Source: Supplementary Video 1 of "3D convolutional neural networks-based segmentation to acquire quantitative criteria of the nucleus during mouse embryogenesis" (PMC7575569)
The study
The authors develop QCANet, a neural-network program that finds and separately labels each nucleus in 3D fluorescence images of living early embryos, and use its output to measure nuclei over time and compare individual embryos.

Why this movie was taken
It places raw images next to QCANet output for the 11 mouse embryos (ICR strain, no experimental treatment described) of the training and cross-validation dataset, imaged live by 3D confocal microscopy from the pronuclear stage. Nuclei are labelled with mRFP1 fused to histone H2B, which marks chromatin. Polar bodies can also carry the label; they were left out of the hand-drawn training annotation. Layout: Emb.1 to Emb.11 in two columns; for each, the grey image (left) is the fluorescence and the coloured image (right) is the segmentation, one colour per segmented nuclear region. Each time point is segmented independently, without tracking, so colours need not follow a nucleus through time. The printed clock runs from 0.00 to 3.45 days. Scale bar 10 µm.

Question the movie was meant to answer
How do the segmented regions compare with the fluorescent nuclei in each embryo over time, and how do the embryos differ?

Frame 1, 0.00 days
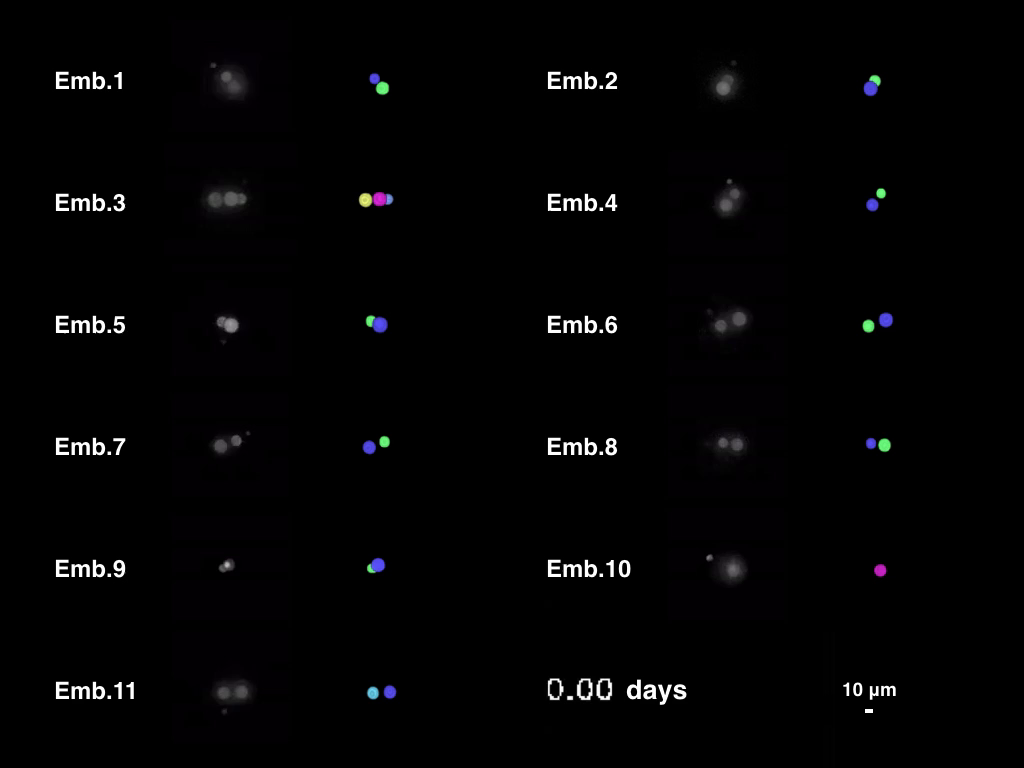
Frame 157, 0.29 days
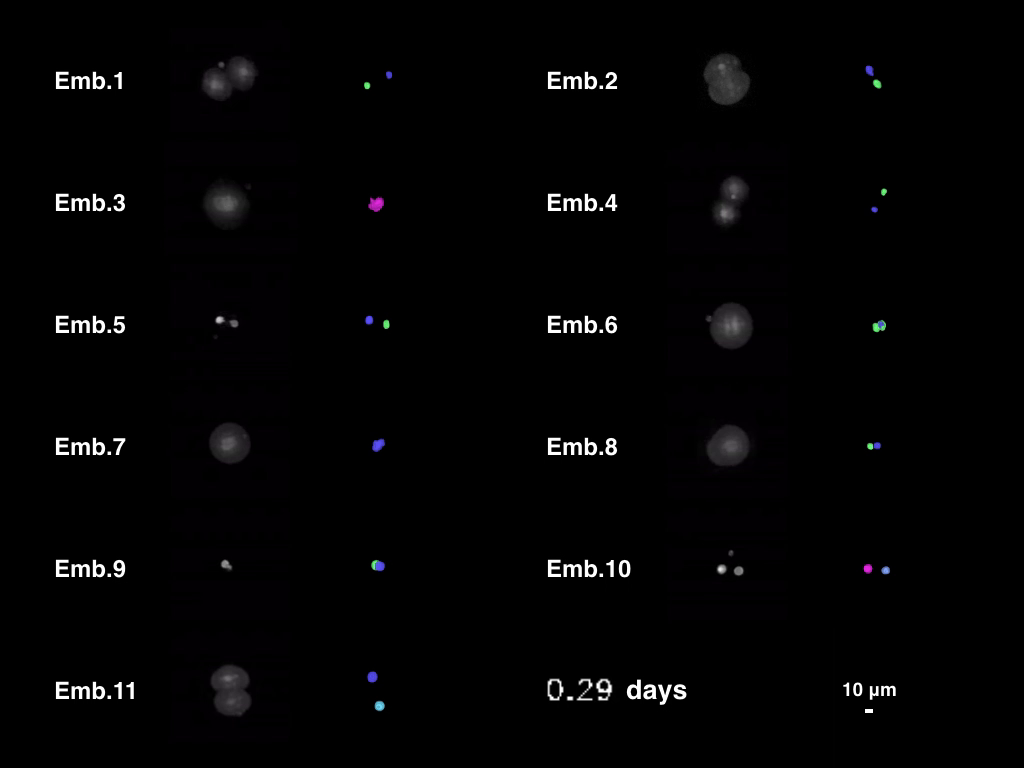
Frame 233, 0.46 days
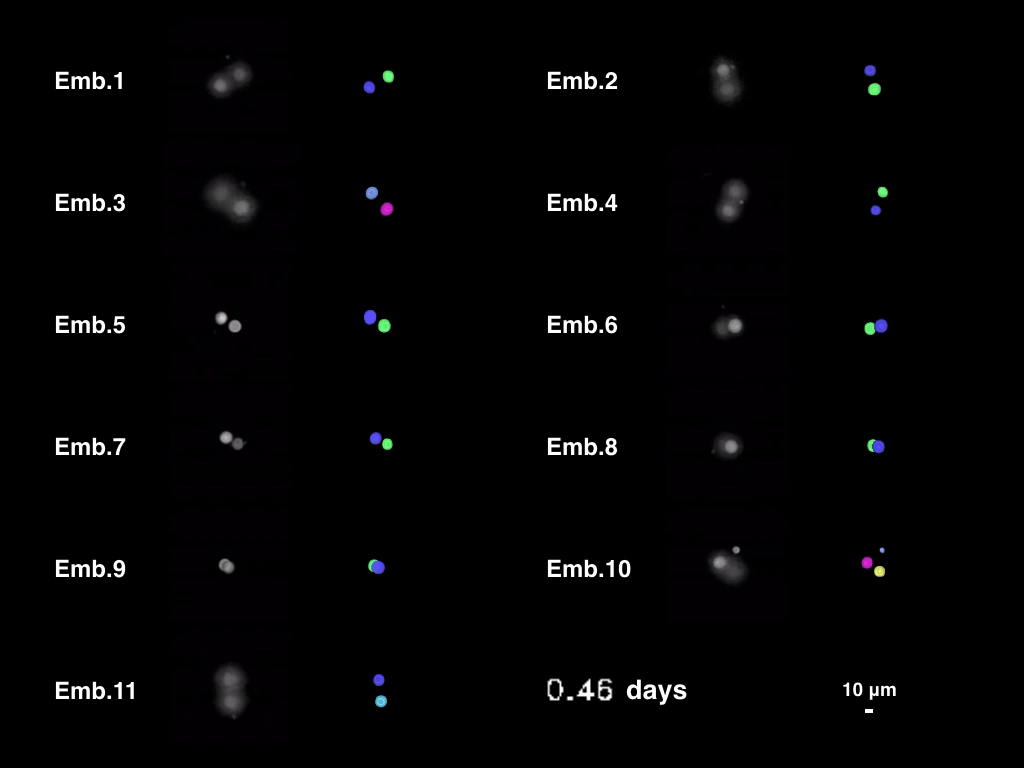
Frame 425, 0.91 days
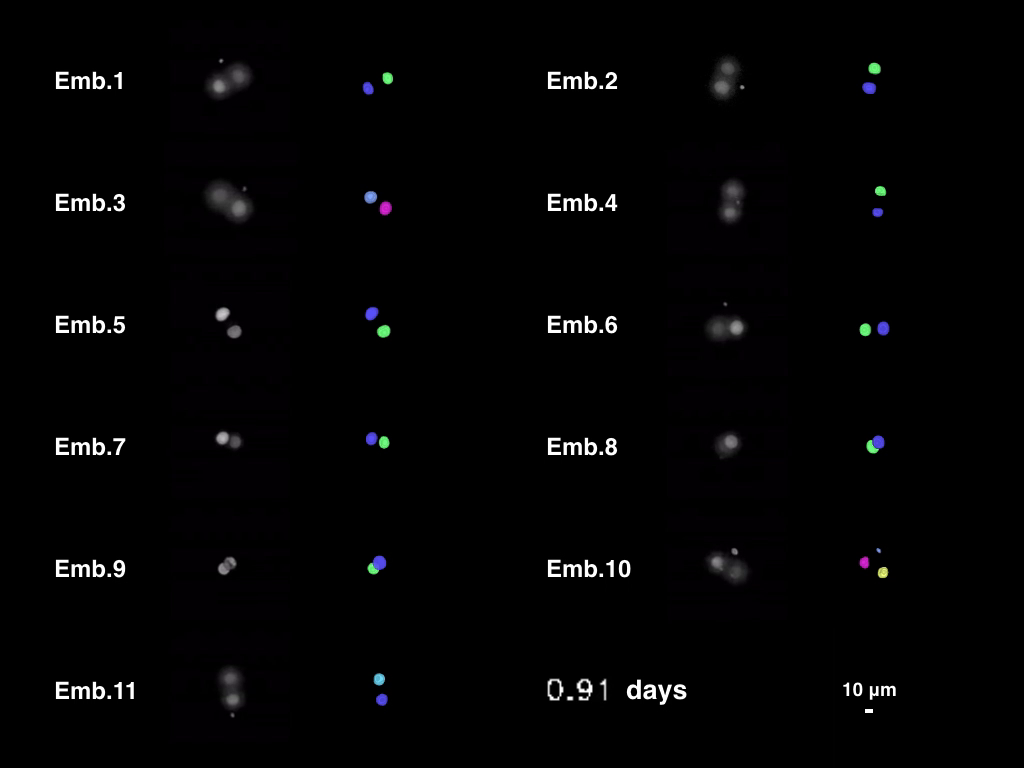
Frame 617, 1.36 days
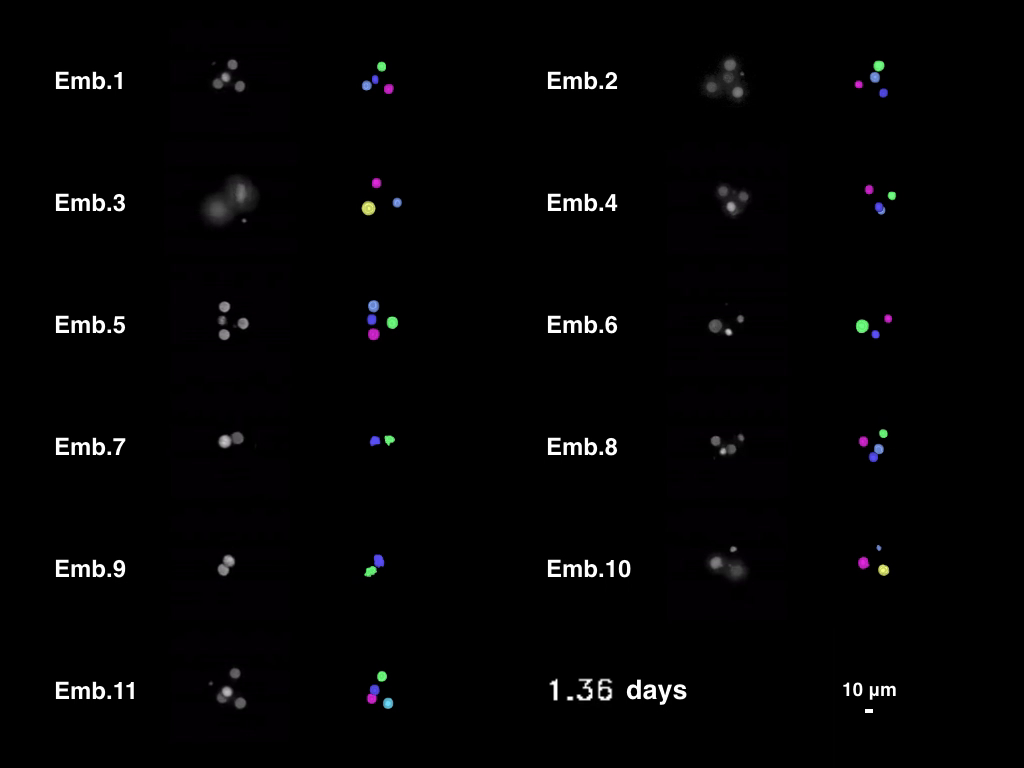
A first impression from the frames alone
Emb.10 could be a one-pronucleus, possibly haploid, embryo. Emb.10 is the only embryo with a single segmented region before its first mitosis, and that region looks about the size of one pronucleus elsewhere. It divides first, then pauses about 28 hours and stalls near ten regions without a clear cavity. From about 2.8 days its nuclei look smaller than those of Emb.3, although both embryos have roughly a dozen; cleavage normally makes nuclear size follow cell number. One haploid genome would explain both the single region and the small nuclei, and haploid mouse embryos are known to develop poorly. The notes treat the single region as overlap or merged labels and do not connect it with the later small nuclei. Overlapping pronuclei followed by chromosome loss remain a strong alternative.

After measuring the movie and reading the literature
One embryo started with a single nucleus
One of eleven filmed mouse embryos (Emb.10) appears to have begun with one nucleus instead of two and later stalled with small nuclear fragments; a half-sized genome is possible but untested, and the paper's day-long 'three-cell stage' for it is really two cells plus a polar body.

Whether Emb.10 is haploid cannot be tested here: there is no chromosome count, DNA stain or z-stack, and the H2B tag comes from injected mRNA that fills the cytoplasm at mitosis. What can be seen is narrower. One of eleven embryos, Emb.10, appears to start with one pronucleus instead of two.

For a hundred frames it shows one smooth nucleus and a polar body; nine embryos show two regions and Emb.3 three. The authors' 3D annotation lists two objects for Emb.10 at day 0, but together they hold only about 7,000 um3, one pronucleus' worth, against about 12,000-17,500 in two-pronucleus embryos. The count then steps from two to three at first division, and the three are two nuclei plus the polar body. A surface-area check could not decide how that volume is split. The nucleus grows smoothly to about 14,000 um3, breaks down first (f106) and cleaves first (f139).

Several measurements weaken the haploid story. The two-cell pause, about 27.5 h, is longest of eleven but within reading error of Emb.9. Two- and four-cell nuclei are in the normal range. Growth to 14,000 um3 also suits both genomes in one nucleus. Only later, from about 2.3 days, are nuclei small for their number: 44 px at ten regions against 75 in Emb.3, although Emb.8 nearly overlaps at eleven. Bright dots and fragments then appear (f1024 on), so mis-segregation or cell death explains small nuclei at least as well. Annotation ends at 18 objects, not ten.

Normal-sized haploid mouse embryos do linger at two cells and arrest (PMC12800424), but their first mitosis was normal, whereas Emb.10 shows stretched chromatin and a tiny body at its first. Emb.4 leaves a similar body and still forms a blastocyst. One-pronucleus eggs may be haploid, diploid or mixed (PMC4334058). I put haploidy at about 45%.

The paper plots the single region and calls Emb.10 abnormal without a cause in the passages read. The firmest by-product concerns this embryo only: its '3-cell stage exceeding 1 day' is two cells plus the polar body; the blastomeres divide about an hour apart (f634, f652-655). Supplementary Fig. 8 shows the same error for Emb.4 in a weaker version of the program, so the error type is known; its presence in Emb.10 is not stated. The raised surface-to-volume ratio then is probably the same artefact (inference).

Decisive tests: the original z-stacks for pronuclei and polar bodies, and chromosome counts in new one-pronucleus zygotes.

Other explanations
(1) Both parental genomes in one nucleus, about 22%. For: growth to about 14,000 um3. Against: about 8,000 at day 0; a lone pronucleus may enlarge anyway (inference).
(2) Uniparental diploid or mixed aneuploid start, about 25%. Not separable here.
(3) Two pronuclei hidden by overlap or merged labels, about 8%. Against: total annotated volume of one pronucleus, no pair separating in about 100 frames, count 2>3 with the polar body included. The surface check neither supports nor excludes two small objects.
(4) Later mis-segregation and cell death as the direct cause of small late nuclei, whatever the starting ploidy, about 70% (overlaps with the others). For: f139-184 and fragments from f1024. Against being specific: Emb.4 also shows a small body after first division and forms a blastocyst (Fig. 8b).
(5) Emb.3 is a poor yardstick: three regions at the start; yet without the NDN module its timeline shows no early third region, so that region is itself uncertain.

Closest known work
Nearest: PMC12800424 (opened). Normal-sized haploid mouse embryos have a prolonged 2-cell stage, errors from the second mitosis and arrest. Same: slow two-cell stage, poor development. Different: engineered known haploids, normal first mitosis. Also opened: PMC10310621 (haploids chosen as 1 pronucleus + 2 polar bodies; poor blastocysts); PMC8188263 (one-pronucleus zygotes in mouse mutants and humans, mostly failed male pronucleus); PMC4334058 (human one-pronucleus eggs: haploid, diploid or mosaic); PMC6972754 (H2B imaging; micronucleus-forming errors lower blastocyst rate). Left as new: only that Emb.10 of this dataset is a one-pronucleus embryo and that its long '3-cell stage' is a polar-body count. No new biology.

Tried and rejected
Summed H2B signal as DNA content: rejected (injected reporter, cytoplasmic signal, apparent rescaling). Annotated surface area to split the two day-0 objects: inconclusive. A check cropped the wrong area; a check gave no output. Outline diameters for Emb.5 and Emb.9 depended on threshold, so areas were not normalised to cell size. Durations mixing figure time with the movie clock were dropped (clocks differ by roughly 0.05 d). Late nuclear size as a haploidy test: rejected, fragments are mixed in. First-mitosis errors as unique to Emb.10: rejected, Emb.4 also leaves a small body.

